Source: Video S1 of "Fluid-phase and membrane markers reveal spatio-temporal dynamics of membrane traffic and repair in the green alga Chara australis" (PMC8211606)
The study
The authors follow the uptake of fluorescent fluid-phase and membrane dyes into the giant internodal cells of Chara australis branchlets, and test which organelles and mechanisms are involved.

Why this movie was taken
It shows the setting in which the dye-labelled organelles are later counted. Chloroplasts normally lie in compact files that hide the cytoplasm beneath, so a small area (about 200 x 150 µm) is irradiated with blue light for 3 min, at least a day before, to make chloroplasts bleach, swell and detach. This leaves a chloroplast-free "window" onto the endoplasm, the inner cytoplasm. The movie is a single grey panel that looks like a bright-field view; no dye or inhibitor is mentioned in the caption. The caption says detached chloroplasts are present. The printed clock runs from 0 to 27.144 s over 105 frames, about 0.26 s apart. Scale bar 25 µm.

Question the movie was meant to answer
What can be seen through the window, and which contents move or stay in place, in what direction and how evenly?

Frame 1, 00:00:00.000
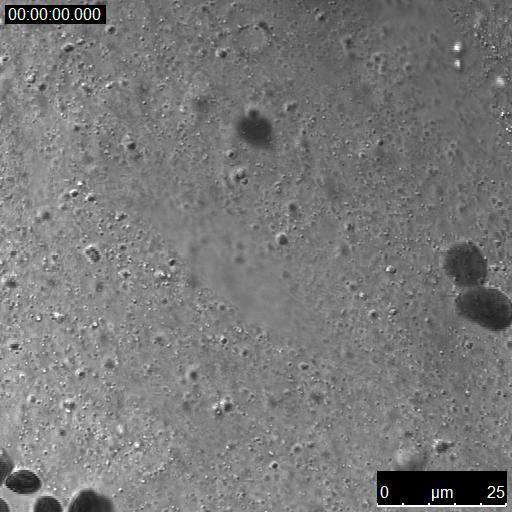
The subject is one giant Chara internodal cell, seen through a hole made in its own chloroplast layer. Just inside the wall and plasma membrane lies a stationary cortex, where chloroplasts are normally anchored in files. Beneath it the endoplasm flows around a huge central vacuole. Earlier work on characean cells shows that myosin on endoplasmic organelles, probably mostly ER, pulls along actin bundles at the inner face of the chloroplast files and drags the surrounding fluid with it. This streaming, often tens of µm per second, mixes a cell far too long for diffusion. The movie asks what is carried, what stays, and how evenly.

The window is open and crowded: hundreds of organelles, from barely resolved granules to bodies 1–3 µm across, fill the cytoplasm. Without labels, their identities (mitochondria, endosomes, peroxisomes, other vesicles) cannot be assigned. Dark, sharply outlined chloroplasts about 6–10 µm long remain at the lower left margin and as a pair at the right; a blurred dark body of similar size, out of focus in the upper middle, is probably a detached chloroplast. A smooth, granule-poor area in the centre may be a large organelle such as a nucleus, or vacuole close beneath thin endoplasm. One still cannot show whether anything streams.

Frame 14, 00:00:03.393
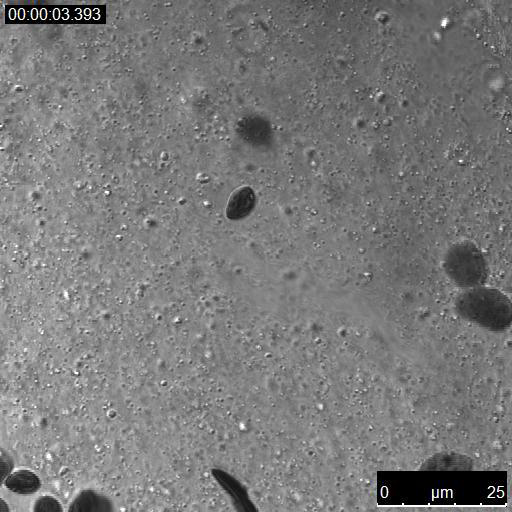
The endoplasm is streaming as a coherent current, carrying loose chloroplasts and smaller organelles past a stationary cortex. Four chloroplasts or chloroplast-sized bodies cross the window from lower right toward upper left without a stop or reversal. Most enter at about 30 µm/s and reach 44–50 as they cross; one, paler than the others and perhaps partly bleached, keeps to about 40–46. Such speeds fit the actin–myosin streaming known in characean cells. A chloroplast the motors do not pull directly would still ride in the fluid they drive, probably the case here. Some tilt as they travel, so they tumble or turn.

The chloroplast pair at the right margin and the group at the lower left hold their places, consistent with cortical anchorage. Two bright granules near the upper right creep about 5–7 µm downstream, at only 1.5–2 µm/s, so they sit in very slow fluid or are loosely held.

Correction: the blurred dark body did not move, so it is not a freely carried chloroplast; the smooth central area moved off downstream within about half a second, so it was a passing organelle-poor patch or large body.

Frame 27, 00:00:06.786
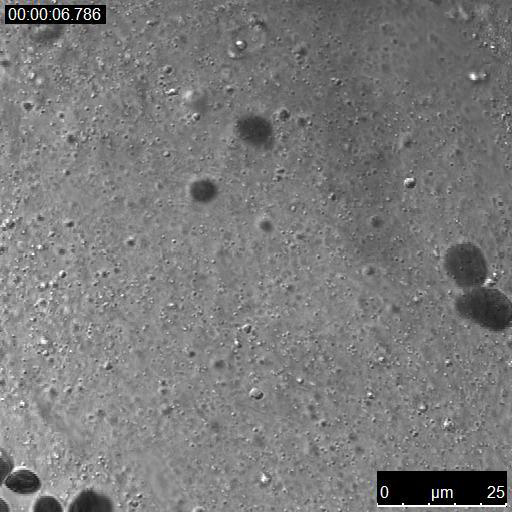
The endoplasm keeps streaming steadily in one direction, but not everything in it travels equally fast. A thin, probably edge-on chloroplast and a small oval body, both nearer the left margin, move at about 43–50 µm/s. A large rounded body further right holds about 40–44 µm/s, and a small round one speeds up from roughly 33 to 45 µm/s while going out of focus. Size, lateral position and depth could all contribute: cargo closer to the motor-driven layer, or farther from a stationary boundary, should ride faster.

Depth seems important, because a broad, very blurred shadow passes left of the anchored pair in the same direction at only about 8 µm/s. It probably belongs to a mass far from the focal plane, toward or within the vacuole.

The large body passes over or under the blurred dark body without stopping or displacing it, so that body probably lies at another depth, outside the current. The marginal chloroplasts stay anchored.

Near the upper right, the first bright pair has crept out past the window edge, and another granule cluster creeps in at about 1.4 µm/s. Flow here is extremely slow but still runs with the stream.

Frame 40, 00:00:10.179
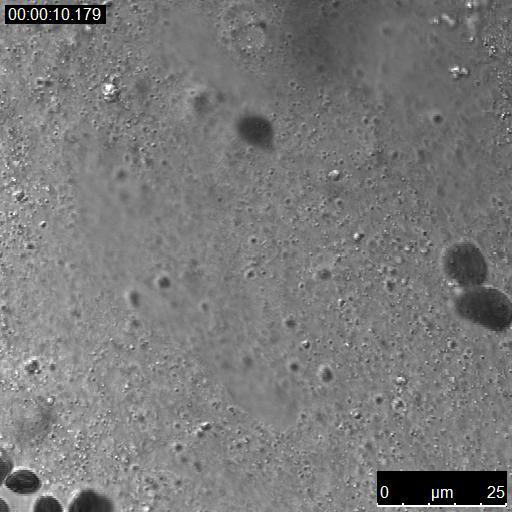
The endoplasm carries mixed cargo in the same direction without pausing, and several bodies gain speed along the way. Two bright, granular aggregates of a few µm move at roughly 36–42 µm/s in the lower half of the window and 45–49 µm/s farther downstream, toward the left margin. A granule to their right rises from about 30 to 37 µm/s. Thus the flow is probably uneven in space, with cargo moving into faster paths or depths. Three chloroplast-sized bodies emerge blurred beside the anchored group at the lower left at about 22–30 µm/s; the first two sharpen, the second reaching 44, whereas the third stays pale and blurred. They probably pass beneath the anchored chloroplasts, and some then rise. Organelle-poor patches also travel through.

The broad shadow drifts on past the fixed dark body at only about 6 µm/s while sharp cargo overtakes it, so deep material probably moves far more slowly.

The upper-right cluster creeps about 4 µm, near 1 µm/s, which favours a slow zone or loose attachment. A pale ring about 6–7 µm wide stays put near the top beyond the blurred dark body, and could be a bleached chloroplast remnant.

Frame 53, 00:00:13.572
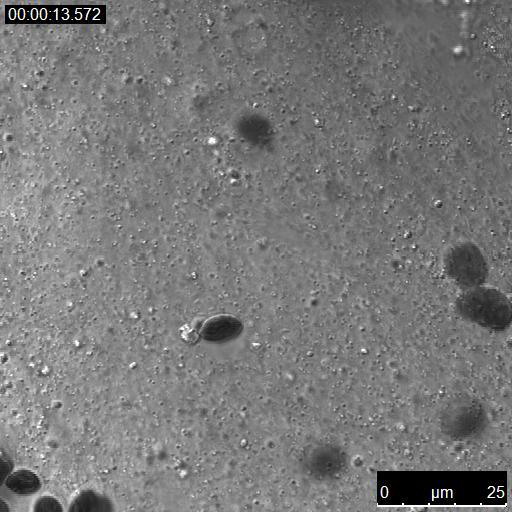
The stream carries a chloroplast and an attached or closely accompanying granular clump as one unit, and the pair turns as it travels. The chloroplast moves at about 37 µm/s and the clump, on its left, at about 40 µm/s, so the pair rotates by roughly 15–20°. Faster flow toward the left would produce this turn, which supports the uneven flow inferred earlier. Two further chloroplast-sized bodies have entered from upstream out of focus, so loose cargo probably occupies several depths.

Bright granules ahead of them gain speed again, from about 35 to 39 µm/s, with no pause or reversal visible. Elongated organelle-poor patches pass through, leaving the endoplasm more evenly granular.

The upper-right granules keep creeping at 1–1.5 µm/s and now look like one compact spot below a line of other granules. They may be held on a cortical strand or track, though overlap could explain the compaction. The anchored chloroplasts, pale ring and blurred dark body stay in place.

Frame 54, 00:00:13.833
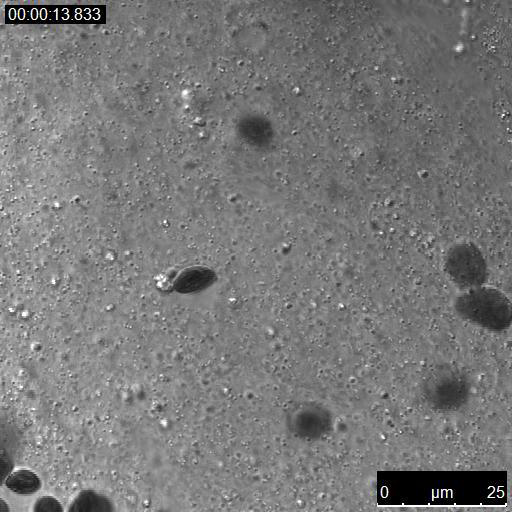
The endoplasm is sheared sideways: neighbouring lanes share one direction but not one speed. In this 0.26 s, bright granules near the left margin travel at about 44–48 µm/s, those in the middle at 37–42, and granules toward the upper right at only 25–28, while clusters at the far right edge do not move. In characean cells, opposite streams are separated by a neutral line where flow falls to zero (PMC12086157), so the slow side may lie near one; weaker drive or drag from the anchored chloroplasts there are alternatives. No opposite stream is seen.

The chloroplast and its clump, still together, move at about 42 µm/s, slightly faster than before, but turn little, so their spin is not steady. The two blurred chloroplast-sized bodies are slower, about 31 µm/s and, nearer the right, 26. A small body beside the first keeps pace with it, so local flow, rather than size alone, probably sets their speed. The blurred dark body and pale ring remain fixed.

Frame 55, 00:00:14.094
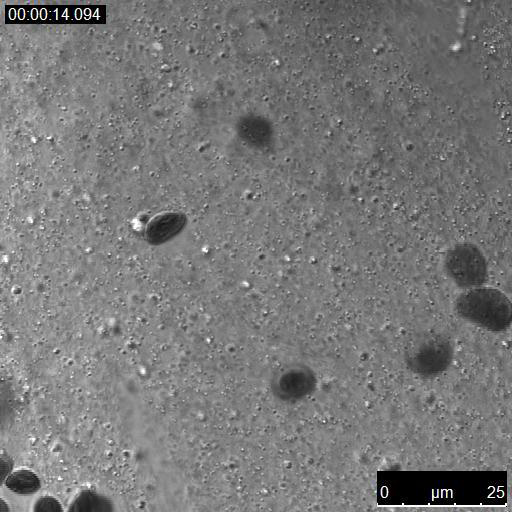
The streaming endoplasm carries the chloroplast and its clump forward, at about 44 and 46 µm/s, while turning them in a way a rigid spin in the plane cannot explain. The clump advances about 9° clockwise around the chloroplast's left side, as faster flow there would produce, but the chloroplast's long axis tilts about 6° the opposite way and its face broadens. The disc is therefore probably also rolling, or the clump is loosely attached. Speed falling with depth, as measured in the related alga Nitella (PMC4690613), could roll it; so could active rotation by actin rings, known on many detached Chara chloroplasts (PMC12086157). The movie shows neither cause.

The two blurred bodies sharpen, so they are probably changing depth. The left one, at about 32 µm/s with its small companion still in step, now shows a dark core inside a paler rim, which could be a light-swollen chloroplast or residual defocus. The right one quickens from about 26 to 29 µm/s. Lane differences persist: granules near the left margin reach about 50 µm/s, central ones 40–43, and one toward the upper right about 23. The anchored chloroplasts and blurred dark body stay put.

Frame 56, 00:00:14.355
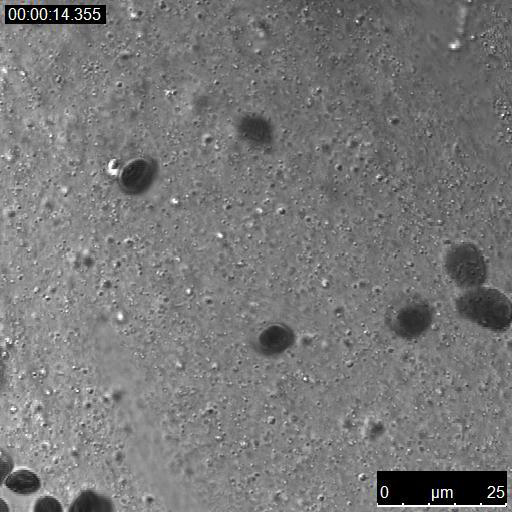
The stream keeps rolling the chloroplast over, or the chloroplast turns itself, as it travels at about 43–44 µm/s with the clump still beside it at about 45. The chloroplast's outline broadens from an ellipse toward round, with one edge sharp and the opposite edge blurred, as expected of a disc turning its face toward us while inclined. This supports out-of-plane turning, but does not show whether flow that differs with depth or active rotation drives it.

The two chloroplast-sized bodies behind it speed up again: the left one, with its companion still in step, to about 36 µm/s, and the right one to about 31 as it draws away from the anchored pair. They are probably entering faster paths or depths. The left body's pale rim has narrowed around its core, while the right one now shows a similar rim, so defocus or tilt explains that look better than the light swelling I suggested.

Granules still range from about 51 µm/s near the left margin to 22 toward the upper right. The anchored chloroplasts and blurred dark body stay fixed.

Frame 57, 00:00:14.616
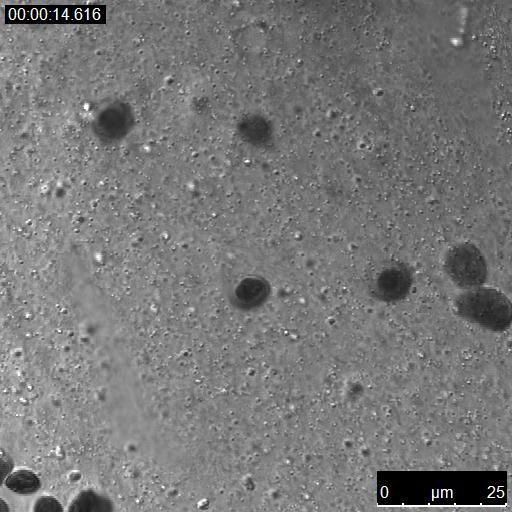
The stream keeps carrying chloroplast and clump as neighbours, both at about 46–47 µm/s, and the clump goes on swinging clockwise around the chloroplast's left side. Their centres stay about 5–6 µm apart, so the faster left side has not pulled them apart; they are attached or share one lane. The chloroplast becomes nearly round and blurs, with a dark core and paler rim like the two bodies behind it, so it is probably changing depth or tilt.

The left of those bodies speeds up again, from about 36 to 39 µm/s, with its companion still in step, whereas the right one holds near 31. The lane contrast is strong: granules near the left margin reach roughly 52–56 µm/s, central ones 40–45, and one toward the upper right about 24. A long organelle-poor streak, nearly parallel to the flow, rides up the fast side, perhaps drawn out by shear.

The anchored chloroplasts, blurred dark body and a faint smudge beside it stay put.

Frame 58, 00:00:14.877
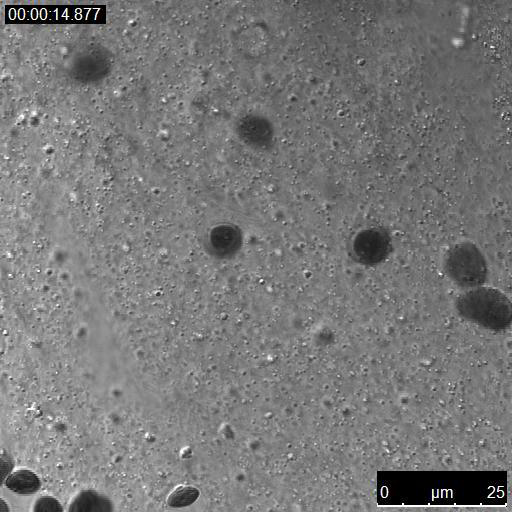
The stream carries the chloroplast and clump on together at about 43–48 µm/s, and both blur as if changing depth together. Their spacing is about 6 µm, within the 5–6.5 µm they have kept since entering, so they remain attached or close neighbours in one lane.

Flow speed remains strongly dependent on lane. The left of the two following chloroplast-sized bodies quickens again, from about 39 to 43 µm/s, with its small companion close behind, while the right one holds near 32. The right body's dark face broadens and sharpens, so it is probably rising or sinking into focus, or turning, without entering faster fluid. Granules reach about 49–56 µm/s near the left margin and 27–29 toward the upper right.

From upstream, a smaller, sharply focused oval chloroplast, about 6 by 4 µm, enters behind a bright body moving at 40 µm/s; loose cargo thus keeps arriving. The anchored chloroplasts, pale ring and blurred dark body stay fixed.

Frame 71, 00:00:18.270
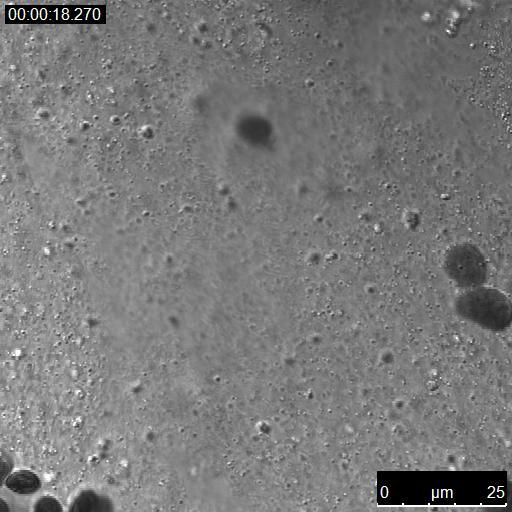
The endoplasm clears its load of loose chloroplasts and brings in granules and large organelle-poor patches instead, so streaming continues while its contents vary. The left chloroplast-sized body leaves at about 45–48 µm/s, the right one at 33–36, and the small oval chloroplast speeds from 42 to about 50 while its outline shrinks and rounds, so it probably rolls. A small, blurred body overtakes through the centre at 51–52 µm/s, where most cargo makes about 44, so some depths run faster than others. Beside the anchored pair, an aggregate manages only about 22 µm/s, again marking the slow side.

A smooth, elongated region roughly 25 µm long, with faint internal strands, crosses at 45–50 µm/s. It could be a nucleus, since characean internodes carry large ones in the stream, but a vacuolar or membrane fold is also possible.

As another clear patch reaches the fixed dark body, its speckling disappears. Those specks were therefore probably passing organelles, which supports its lying at another depth. At the upper right, the compact spot creeps away from the line of granules at 2–3 µm/s, so they are not one rigid cluster.

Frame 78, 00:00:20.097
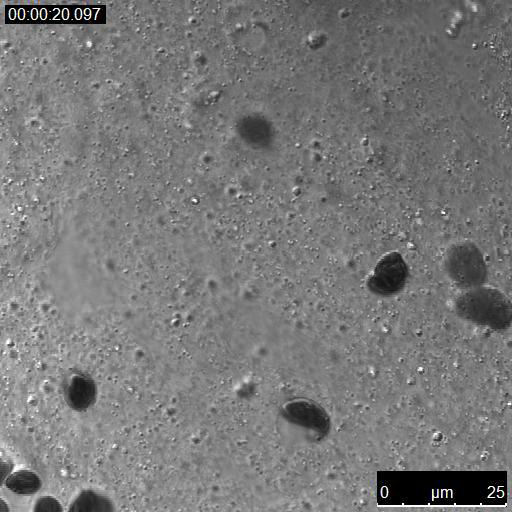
The stream brings in three more loose chloroplasts, two of unusual shape. One is indented and filled with curved internal bands; another is a sharply focused crescent with a pale, faintly outlined lobe in its hollow. All three are still dark, so they are not simply bleached. The crescent could be a light-swollen chloroplast with its thylakoids pushed aside, better supported than the blurred rims seen earlier, though a curled disc or an adhering vesicle is possible. The indented one need not be damaged: chloroplasts with division furrows also occur without irradiation (PMC12086157).

The banded chloroplast speeds up from about 22 to 34 µm/s as it leaves the lower right margin and passes the anchored pair, its outline changing as it tumbles. The crescent makes only 25–29 µm/s, while a granular clump just to its left makes about 35. Sideways position alone cannot explain that ordering, so depth probably matters too. Another chloroplast emerges beside the lower-left anchored group at 33–37 µm/s. The slow aggregate noted earlier still holds 20–24 µm/s; the anchored chloroplasts, dark body and pale ring stay fixed.

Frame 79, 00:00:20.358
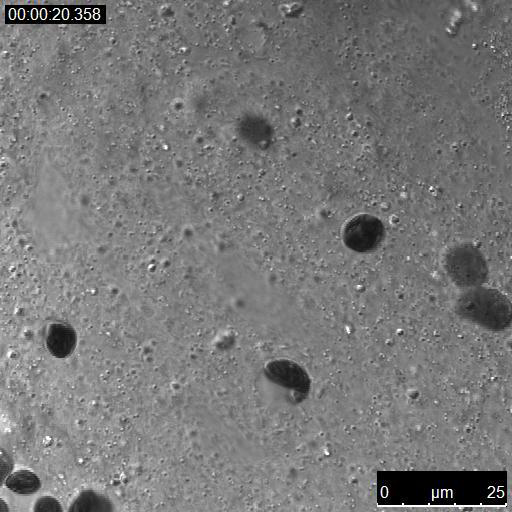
The stream keeps turning its loose chloroplasts, and this changes how they look. The banded chloroplast loses its indentation from view and becomes nearly round as it travels at about 35–37 µm/s, so the notch is either hidden at this angle or was an inclined disc seen partly edge-on; one view cannot decide. The crescent's pale lobe, however, moves with it through the interval, so the lobe is probably attached. This keeps a swollen chloroplast or adhering vesicle likely; a small body with an internal outline is now clearer at its tail.

The crescent quickens from 25–29 to about 32 µm/s and the left chloroplast from 33–37 to about 41, as if entering faster paths or depths. The clump still outruns the crescent at about 38. Granules reach about 45 µm/s left of centre but only 19–23 just downstream of the anchored pair, so shear persists while the anchored chloroplasts and fixed dark body stay put.

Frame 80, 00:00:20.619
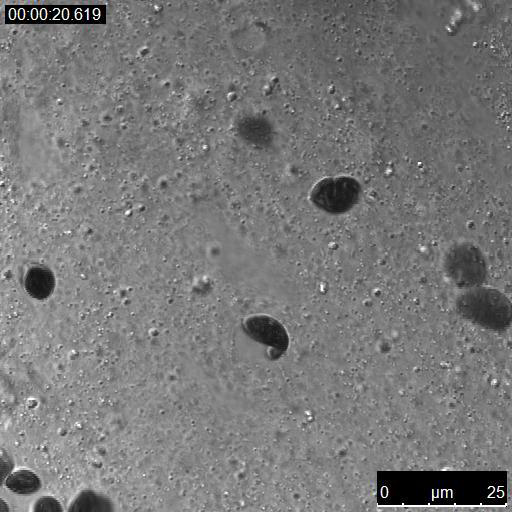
The stream carries the banded chloroplast on at about 35 µm/s as it turns again, and its indentation returns: it is now kidney-shaped, about 9–10 µm long, with a crease running inward from the notch. Since the notch comes back as the body turns, it is probably a real cleft seen only from some angles. Folding, light damage or a division constriction could each produce it; chloroplasts with stable division furrows are known in this species (PMC12086157).

The crescent's smooth, faintly outlined lobe travels with it again, and the dark part now hooks around the small body at its tail. That favours a swollen chloroplast with its thylakoids pushed aside, though an adhering vesicle still fits.

The crescent quickens again, from about 32 to 36 µm/s, the left chloroplast from 41 to 45 and the clump from 38 to 44, while granules just downstream of the anchored pair stay at 20–22. A bright speck at the fixed dark body's edge is gone, as expected of passing cargo at another depth.

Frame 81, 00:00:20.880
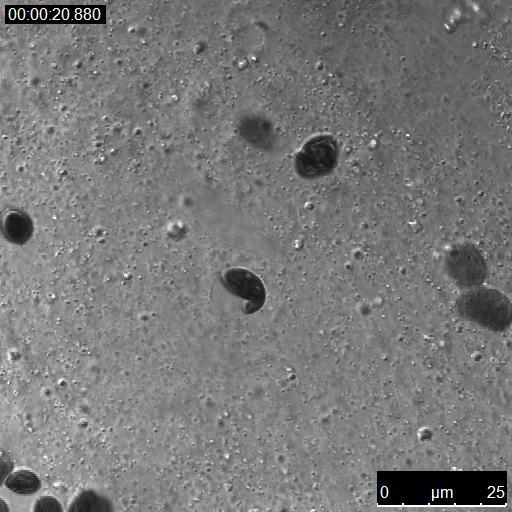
The banded chloroplast turns sharply in the stream, and its cleft goes round with it. The notch swings from the leading edge to the left flank, about 60° counterclockwise if the turn lies in the image plane, and the outline shortens while curved internal bands reappear. This supports a cleft belonging to the chloroplast itself, although its cause remains open. The sideways speed gradient here, about 13 µm/s over 11 µm, should turn it clockwise by only about 10° in this interval. Rolling in depth is therefore likely, or active rotation by actin rings, which many detached Chara chloroplasts show (PMC12086157).

This chloroplast also slows slightly, from about 35 to 32 µm/s, as it approaches granules moving at only 19–26 toward the upper right. The left chloroplast and the clump stay near 45, while the crescent still quickens, to about 39, so acceleration is not the general rule along the path; each body probably follows its local lane and depth. The crescent keeps its lobe and tail body and has turned only about 10° clockwise since 20.1 s, as gentle sideways shear would do. The anchored chloroplasts and dark body stay put.

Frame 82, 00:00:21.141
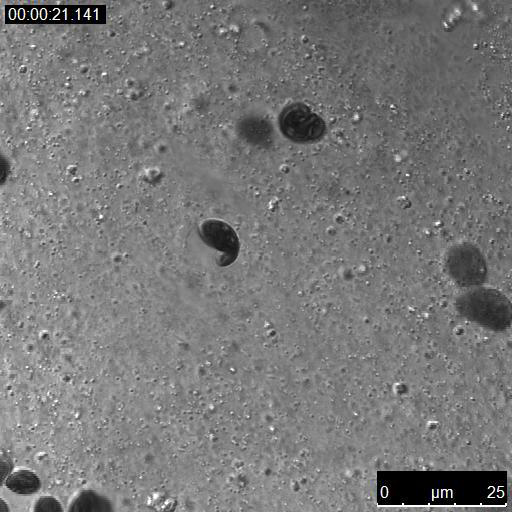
The stream flips the banded chloroplast over again and slows it, from about 32 to 27 µm/s, as it passes close to the fixed dark body. Granules just to its right travel at 23–25 µm/s, so it has probably settled toward the speed of its slow lane; drag from nearby stationary structures could add to this. Its cleft now opens on the upper right flank, with curved bands bordering it. That does not continue the modest counterclockwise turn I described, so out-of-plane tumbling is more likely, unless there is a second cleft. The dark body stays put beside it, as expected at another depth.

The crescent holds its shape, faint lobe and tail at about 40 µm/s, its quickening nearly over, while the clump stays near 45. Granules left of centre reach 48–51, so the lane contrast persists. A coarse granular aggregate enters beside the lower-left chloroplasts, which remain anchored like the right-hand pair.

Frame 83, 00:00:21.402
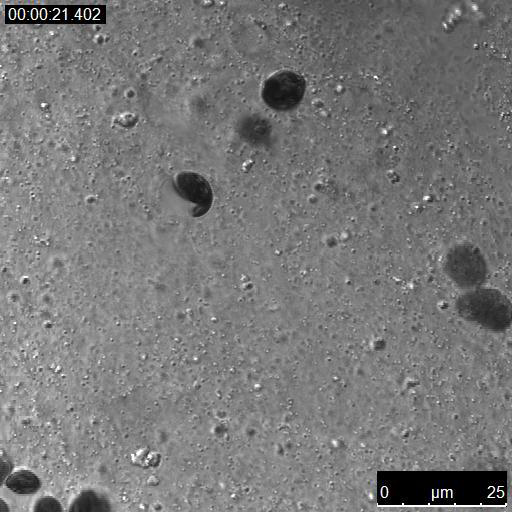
The stream has stopped slowing the banded chloroplast and now carries it at about 27–28 µm/s, while granules to its right move at 20–24. It draws clear of the fixed dark body without speeding up, so its slow lane explains the earlier slowing better than local drag from that body. Its outline becomes nearly round, about 8 µm across, and the cleft is lost from view, as expected if it keeps tumbling out of plane.

A small ringed granule, carried at about 34 µm/s, now overlaps the dark body and remains sharp against its blur. This directly supports the body lying at another depth, and shows that its apparent internal details can be passing cargo.

The crescent has reached a steady 40 µm/s, keeping its faint lobe and tail, and the clump holds 45–46. Granules reach about 51 µm/s farther left, against about 22 beside the anchored pair, so shear persists. The left chloroplast has left the window, while the anchored chloroplasts stay put.

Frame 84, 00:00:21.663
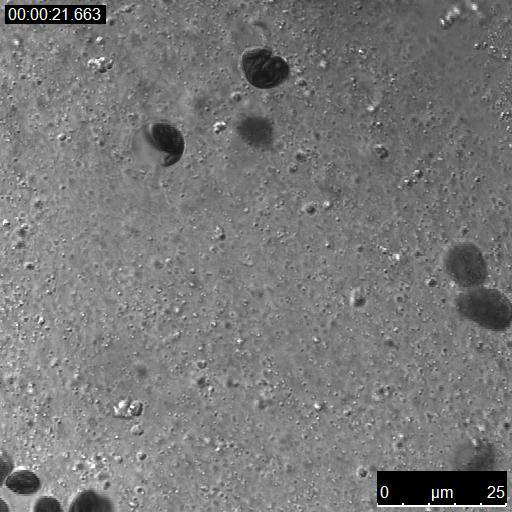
The stream slows the banded chloroplast again, from about 27 to 21 µm/s, so I was premature in saying its slowing had stopped. It now matches the 20–22 µm/s of granules just to its right, as expected if it has drifted or rolled fully into slow fluid. Its cleft reappears at the upper edge, giving two lobes with curved bands; coming and going as the body tumbles, it remains best read as a real fold or constriction.

The crescent reaches about 43 µm/s, and its faint lobe now nearly completes a rounded outline about 10 µm across. This favours a swollen chloroplast with thylakoids pushed to one side, though an adhering vesicle is not excluded.

Central cargo moves more obliquely leftward than cargo near the left margin, so streamlines probably converge there, which could help explain earlier accelerations. The ringed granule has left the fixed dark body, which is smooth again, while another blurred, probably detached chloroplast appears at lower right.

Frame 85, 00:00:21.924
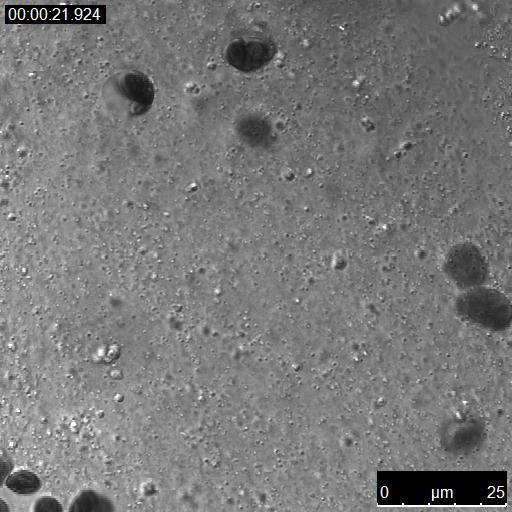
The banded chloroplast stays on the slow side of the stream as it reaches the fixed pale ring. Its centre advances at only about 15–17 µm/s in this interval, while a granule close on its right moves at about 24 and one on its left at about 30. Yet over the last three intervals it averages about 22 µm/s, close to its lane. A body 10 µm across that changes outline as it tumbles can shift its apparent centre by enough to mimic such a brief lag, so contact with the ring or cortex is possible but not shown. It presents two side-by-side lobes with the cleft between them, again consistent with a real fold or constriction.

The crescent continues freely at about 44 µm/s, its lobe's faint outline now closing a nearly complete circle with the thylakoid-dark part, further favouring a swollen chloroplast. The blurred newcomer at lower right moves at only about 16–18 µm/s, beside the slow margin. The anchored chloroplasts and fixed dark body stay put.

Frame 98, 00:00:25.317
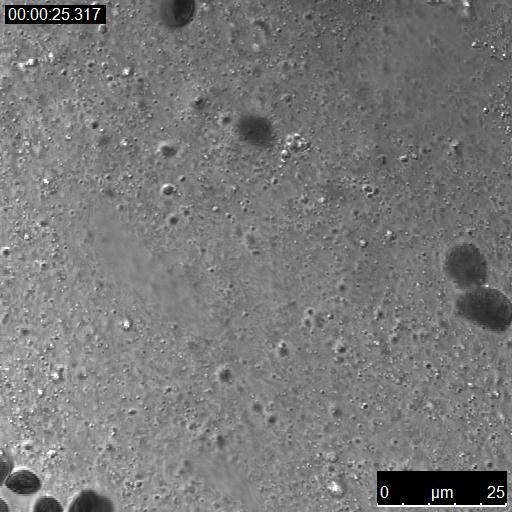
The stream carries the blurred chloroplast across the whole window and out of its slow lane: it quickens from about 22 to 35 µm/s, sharpens, turns edge-on into a thin lens, then shows a broad banded face. A granular aggregate following nearly the same path averages about 31 µm/s where this chloroplast made only 22–28, so a change of depth probably contributes as well as drift to the left. Bright granules stay just ahead of it for a time, loosely attached or sharing its flow. It crosses the fixed dark body without slowing, further evidence that the body lies at another depth.

The banded chloroplast passed the pale ring and left the window without stopping, so it was not captured there. Smooth, organelle-poor patches, elongated along the flow, follow on the left, perhaps drawn out by shear. The anchored chloroplasts and ring stay put. At the upper right, the line of granules turns and creeps to the window edge at about 1–1.5 µm/s, while a small row of granules nearer the margin does not move.

